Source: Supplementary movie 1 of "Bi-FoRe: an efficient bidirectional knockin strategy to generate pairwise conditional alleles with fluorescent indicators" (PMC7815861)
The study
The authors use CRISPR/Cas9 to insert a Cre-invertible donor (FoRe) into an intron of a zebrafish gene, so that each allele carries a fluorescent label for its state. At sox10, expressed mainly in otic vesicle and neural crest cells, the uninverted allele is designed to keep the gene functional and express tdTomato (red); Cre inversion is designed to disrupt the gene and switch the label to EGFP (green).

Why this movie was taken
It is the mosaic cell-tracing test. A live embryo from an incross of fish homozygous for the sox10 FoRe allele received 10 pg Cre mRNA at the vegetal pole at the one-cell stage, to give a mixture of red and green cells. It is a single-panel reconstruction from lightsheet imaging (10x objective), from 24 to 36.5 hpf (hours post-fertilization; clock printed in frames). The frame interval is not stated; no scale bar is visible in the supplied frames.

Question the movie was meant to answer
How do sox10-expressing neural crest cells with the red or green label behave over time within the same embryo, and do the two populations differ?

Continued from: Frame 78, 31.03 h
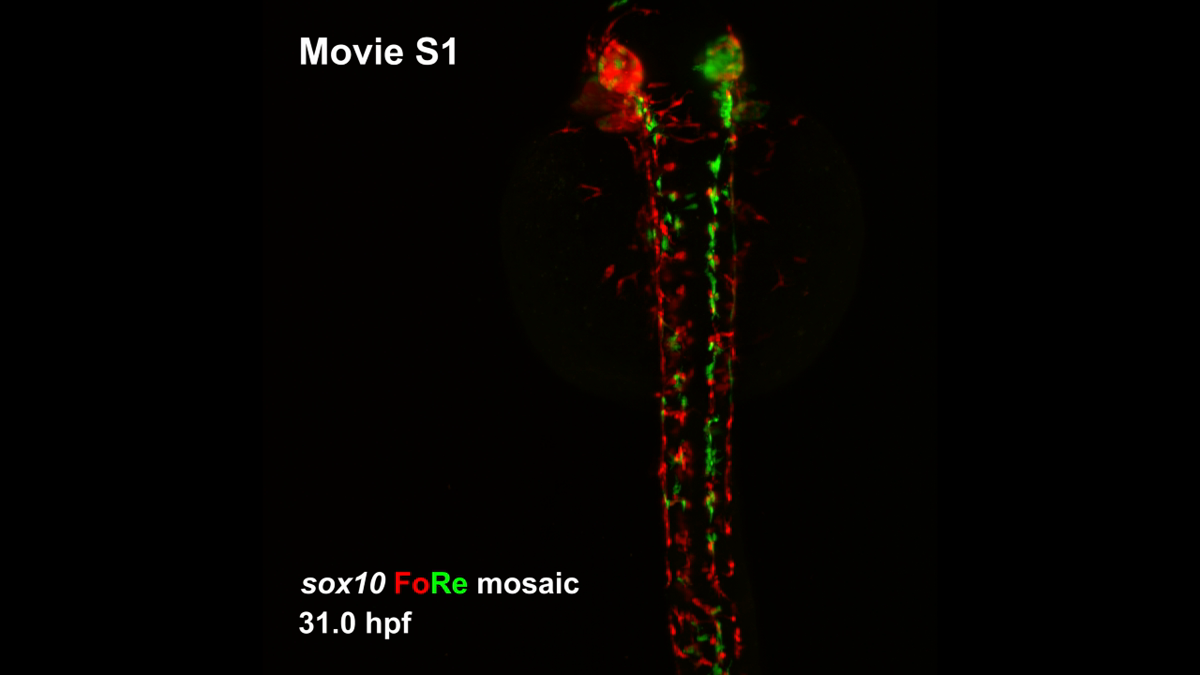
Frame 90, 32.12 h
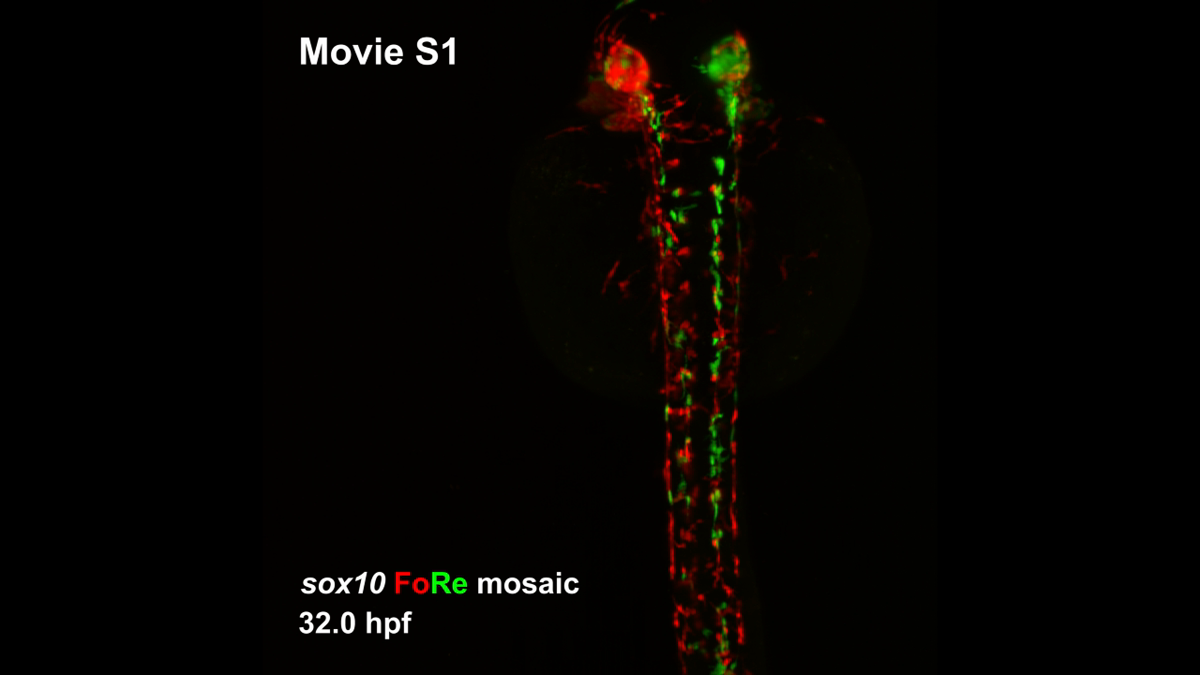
The tdTomato crest cells resume directed outward movement, and cells that had been probing now mostly settle on one axis. The V-shaped lone flank cell resolves into a spindle pointing away from the trunk, its outer tip slightly farther out, which supports the earlier idea that its two arms were competing leading edges. The cell beside the tdTomato-rich otic region loses its branches and stretches well outward; the slender pair beside the EGFP group lengthens and gains some distance. Opposite, the anterior-most outer cell also advances. At the front of the head, the arc has broken, leaving a compact tdTomato cell on its own near the midline. Toward the midline of the hindbrain, tdTomato processes mainly re-fork.

Most EGFP cells stay in the medial strands but keep protruding: one beside the tdTomato-rich otic region forks, and fine processes from the EGFP-rich otic region become more distinct. On the outer tract, the two EGFP profiles move tailward by about one segment, passing tdTomato cell bodies that hardly move. So EGFP cells still fail to spread over the yolk, but along the presumed nerve they travel at least as fast as their neighbours. Any Sox10 requirement may depend on the route or lineage.

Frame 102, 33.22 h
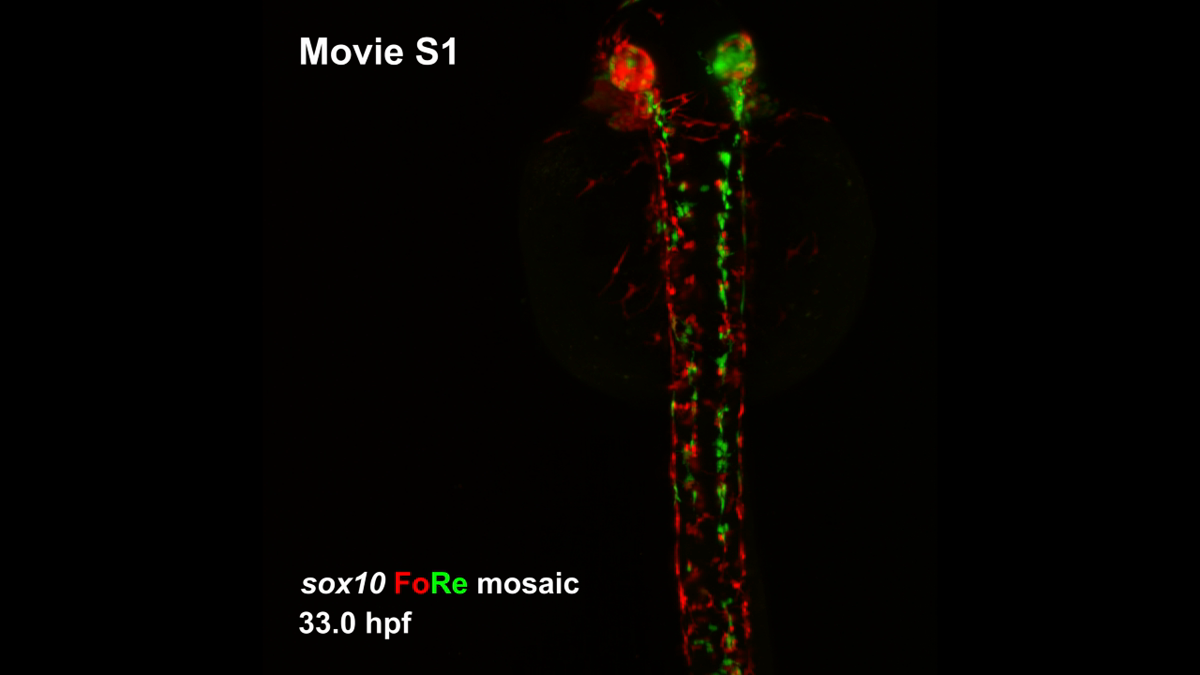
The tdTomato crest cells carry on dispersing, now by body translocation as well as extension. Beside the tdTomato-rich otic region, the outermost cell moves outward as its rear draws up more than its front advances, leaving a shorter spindle. This is what a completed migration step looks like, probably driven by actomyosin contraction behind a stable front. The lone flank cell swings to an oblique axis with little net gain, while a slender process now extends from the strand toward it. Beside the EGFP group, the slender pair parts: one cell lengthens headward as the other bends tailward, perhaps after contact repulsion. Toward the midline, tdTomato processes straighten and extend across most of the gap.

Most EGFP cells stay close to the medial strands. The midline cells shorten and become compact, as they have before, so this is no sign of death, while a cell behind the tdTomato-rich otic region stretches along the strand. The two EGFP profiles on the outer tract are the exception: they gain about another segment tailward, again threading past tdTomato cells. EGFP cells therefore combine rare sideways dispersal with sustained travel along the presumed nerve.

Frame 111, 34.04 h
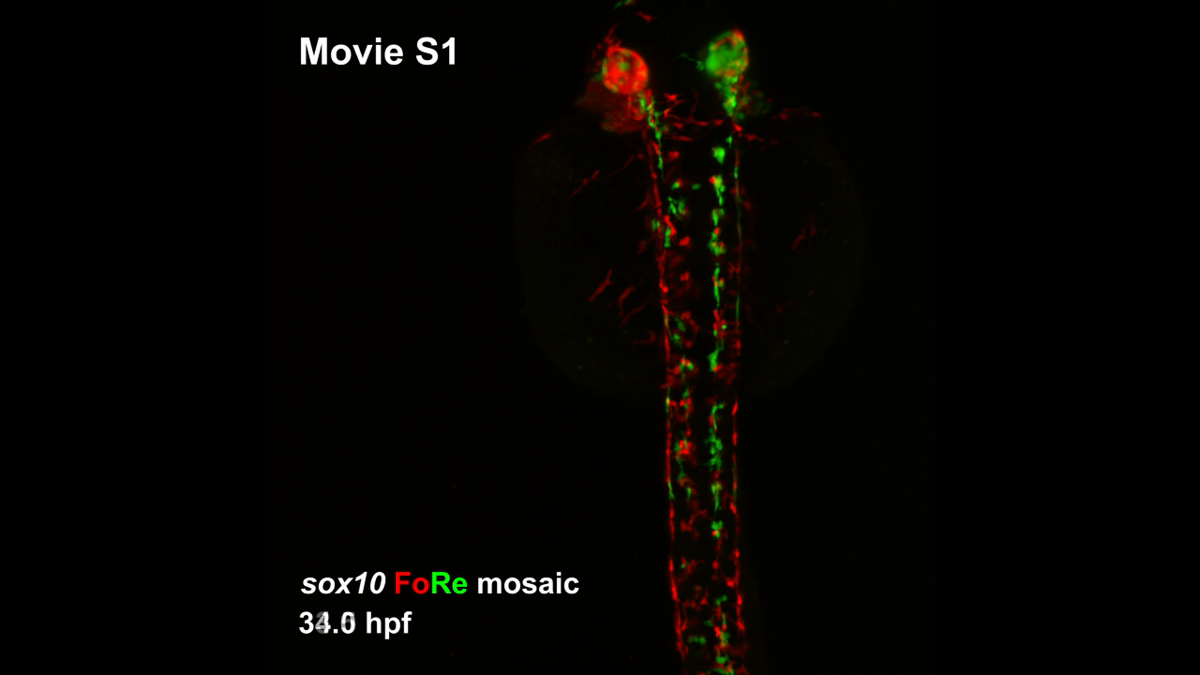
The tdTomato crest cells keep migrating, each on its own course rather than as a wave. Beside the tdTomato-rich otic region, the outermost cell travels farther out as a short spindle, its rear clearly following, so the step begun earlier continues. The lone flank cell regains branches, and the process from the strand lengthens until it nearly reaches it, possibly a follower on the same path, though contact is not resolved.

Near the EGFP group, the slender cell that had lengthened headward now moves tailward and outward, and its bent partner straightens alongside. This weakens my contact-repulsion explanation, since the pair did not keep separating. Toward the midline, tdTomato cells re-branch without clear net travel.

A fine EGFP process now extends farther from the EGFP-rich otic region toward the midline, where EGFP cells had earlier joined the vesicle's outline; it is either a crest protrusion or perhaps a sensory axon. Other EGFP cells in the medial strands, including the compact midline pair, stay put. On the outer tract, the EGFP profiles are slowing among tdTomato cells and partly overlap them. The contrast remains one of sideways travel.

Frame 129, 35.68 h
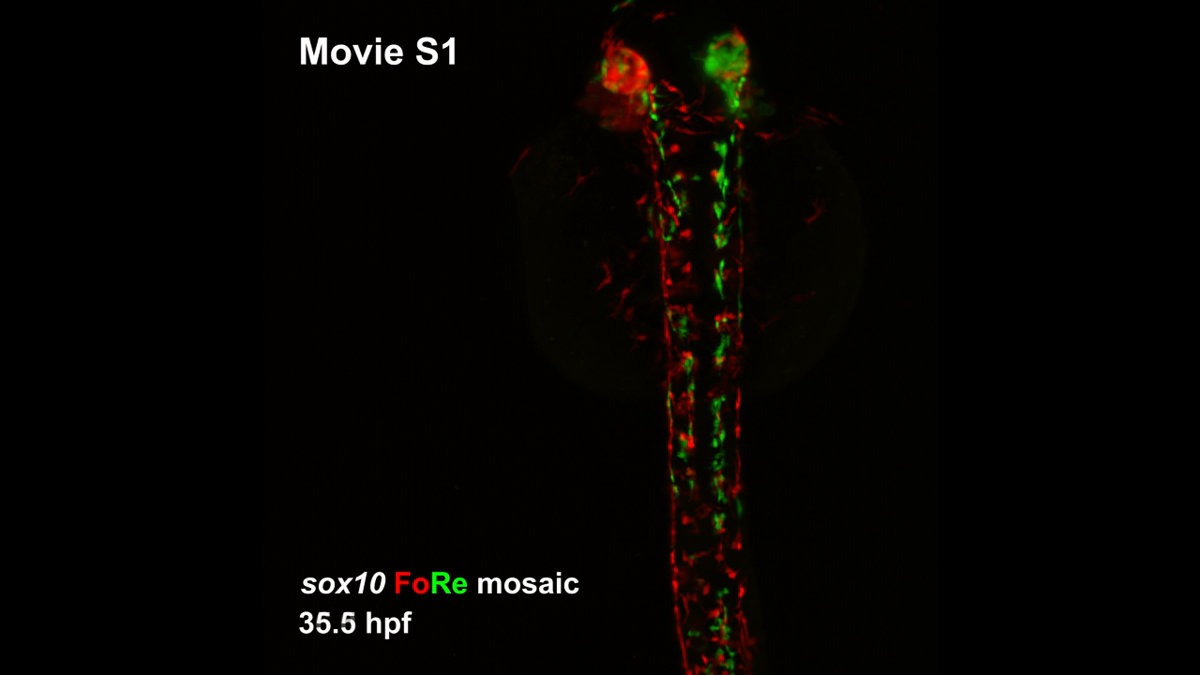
The tdTomato crest cells keep dispersing: the outermost one behind the tdTomato-rich otic region travels farther out and tailward, turning to lie along the edge of the yolk. Its body has clearly translocated, probably on the lateral pathway over the yolk. The branched cell nearer the trunk does not follow: it and the process from the strand are fainter, so my follower idea gains no support. Farther back, the slender cells re-branch and bend with little net gain. Between the otic regions, tdTomato cells send longer, branched processes across the gap.

EGFP cells beside the tdTomato-rich otic region now put out two fine processes toward the midline, alongside the tdTomato ones, but their bodies stay near the strand. The EGFP group draws out into a slender streak and the blocks opposite taper tailward, all without leaving the medial strands. On the outer tract, EGFP advances by another half segment, then lies nearly still between two tdTomato cells, perhaps settling into the glial chain. The fine process from the EGFP-rich otic region shortens, making a transient protrusion somewhat likelier than an axon. EGFP cells thus still protrude, but gain little sideways distance; how much Sox10 each retains is unknown.

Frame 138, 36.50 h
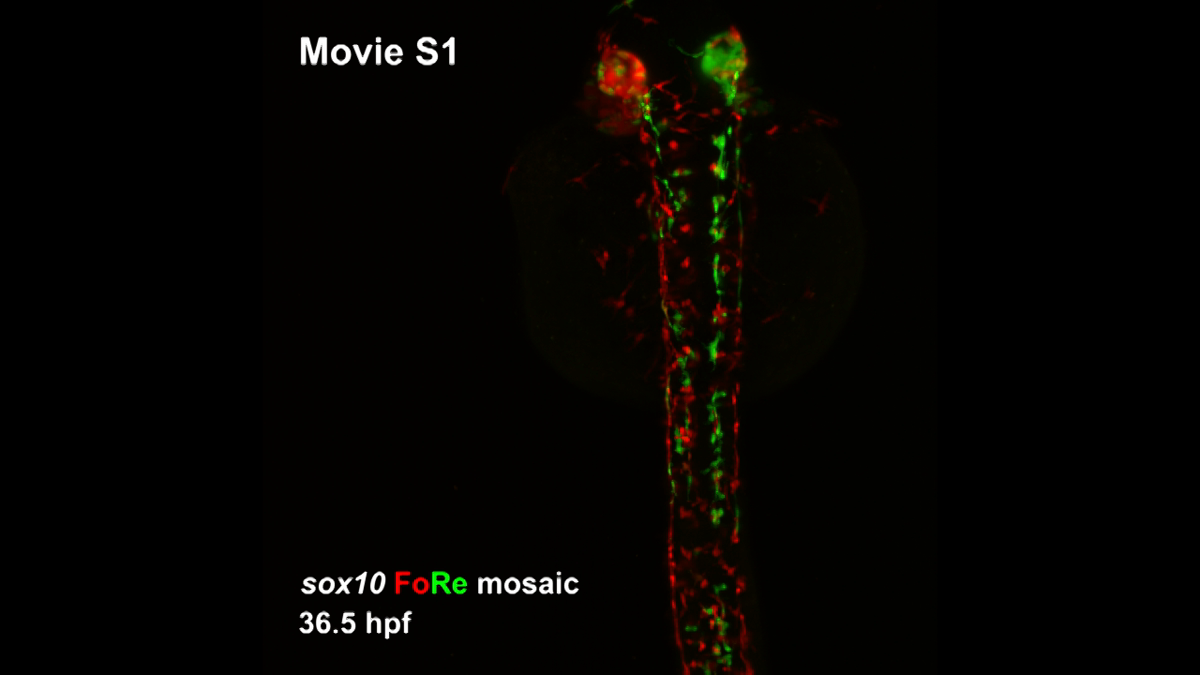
The tdTomato crest cells end the movie still migrating, though most now change shape more than they travel. The outermost cell moves a little farther tailward along the yolk edge. The branched cell nearer the trunk brightens and regains clear arms, so its fading was not a loss, and the slender cells farther back shorten into compact V or branched forms. Between the otic regions, long tdTomato processes mostly draw back into forked cells and short spindles.

EGFP cells beside the tdTomato-rich otic region largely retract their midline processes and become a thin, beaded chain along the strand; opposite, one block stretches lengthwise. The fine process from the EGFP-rich otic region regrows well beyond its earlier length, with a curled tip, so I was too quick to favour a transient protrusion; an axon remains possible.

Over the whole movie, tdTomato cells account for nearly all spread over the yolk, while most EGFP cells protrude beside the medial strands. This fits a Sox10 requirement for sideways dispersal. But EGFP cells on the outer tract, with little or no tdTomato, ended about seven segments tailward of where they began, and at least one divided on the way. Losing an allele's tdTomato label therefore does not by itself abolish migration.

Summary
Sox10 supports the specification, survival and dispersal of non-skeletal neural crest. In this mosaic, tdTomato reports an intact sox10 allele and EGFP an inverted, presumably disrupted one. At 24.00 h, both labels occupy strands along the trunk and patches in the otic vesicles and probable branchial arches, and most scattered lateral cells already carry tdTomato. From 25 to 29 h, tdTomato cells extend, round up and change direction; some gain distance, while one lone cell turns back. In the medial strands, tdTomato cells gather into segmental clusters by 28.65 h. From about 29 h, a tdTomato cell arcs around the front of the head and separates by 32.12 h. By 30.57 h, slender tdTomato cells lie well outside both strands, probably pigment precursors, and by 36.50 h one lies along the yolk edge. Most EGFP cells remain beside the medial strands, remodelling. The exception is the outer tract, probably the lateral line nerve: EGFP cells there travel tailward throughout, about seven segments in all, and one divides at about 28 h. Elsewhere an EGFP cell moves from the medial strand onto the opposite tract. No cell death is evident.

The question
The movie answers partly. The two populations differ in sideways dispersal: nearly all labelled area over the yolk is tdTomato from start to finish. They do not clearly differ along the outer tract, where EGFP cells advance among tdTomato cells and pass some of them. The difference therefore depends on route or lineage, and is not a general loss of travel. This fits a Sox10 requirement within lateral-pathway cells, because both populations share one embryo. However, the bias exists at 24.00 h, so its onset was missed. The tdTomato label also brightens over the first hours, which makes cells appear without moving, and the view from above hides descent between neural tube and somites. This is one embryo, and EGFP may hide leftover Sox10, faint tdTomato or a different crest sublineage. Neither fate nor later survival is shown.

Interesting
First, EGFP cells travel tailward along an outer tract from 24 to about 34.7 h, then slow between tdTomato cells. They show little or no tdTomato, so an intact copy is not evident, yet glia on this nerve are severely reduced in sox10 mutants [PMC5333849]. Leftover Sox10, incomplete disruption or help from normal neighbours could explain it. I am confident in the movement, moderately in the glial identity. Nerve and glial markers, Sox10 staining and transplants of fully mutant cells would separate these.

Second, one of these EGFP cells rounds up, splits and re-elongates between 27.7 and 28.4 h. Schwann cells are known to proliferate as they migrate along lateral line axons [PMC3957165]. I am confident in this division; a second rounding at 29.38 h is unresolved. A nuclear reporter would allow division rates to be compared between labels.

Third, most medial EGFP cells protrude repeatedly without going sideways (25–36 h). Sox10 loss may spare protrusion but impair polarity, guidance or pigment fate. I am moderately confident in the behaviour, less in the cause. Side-view tracking with membrane reporters, then genotyping sorted EGFP-only cells, would test this.

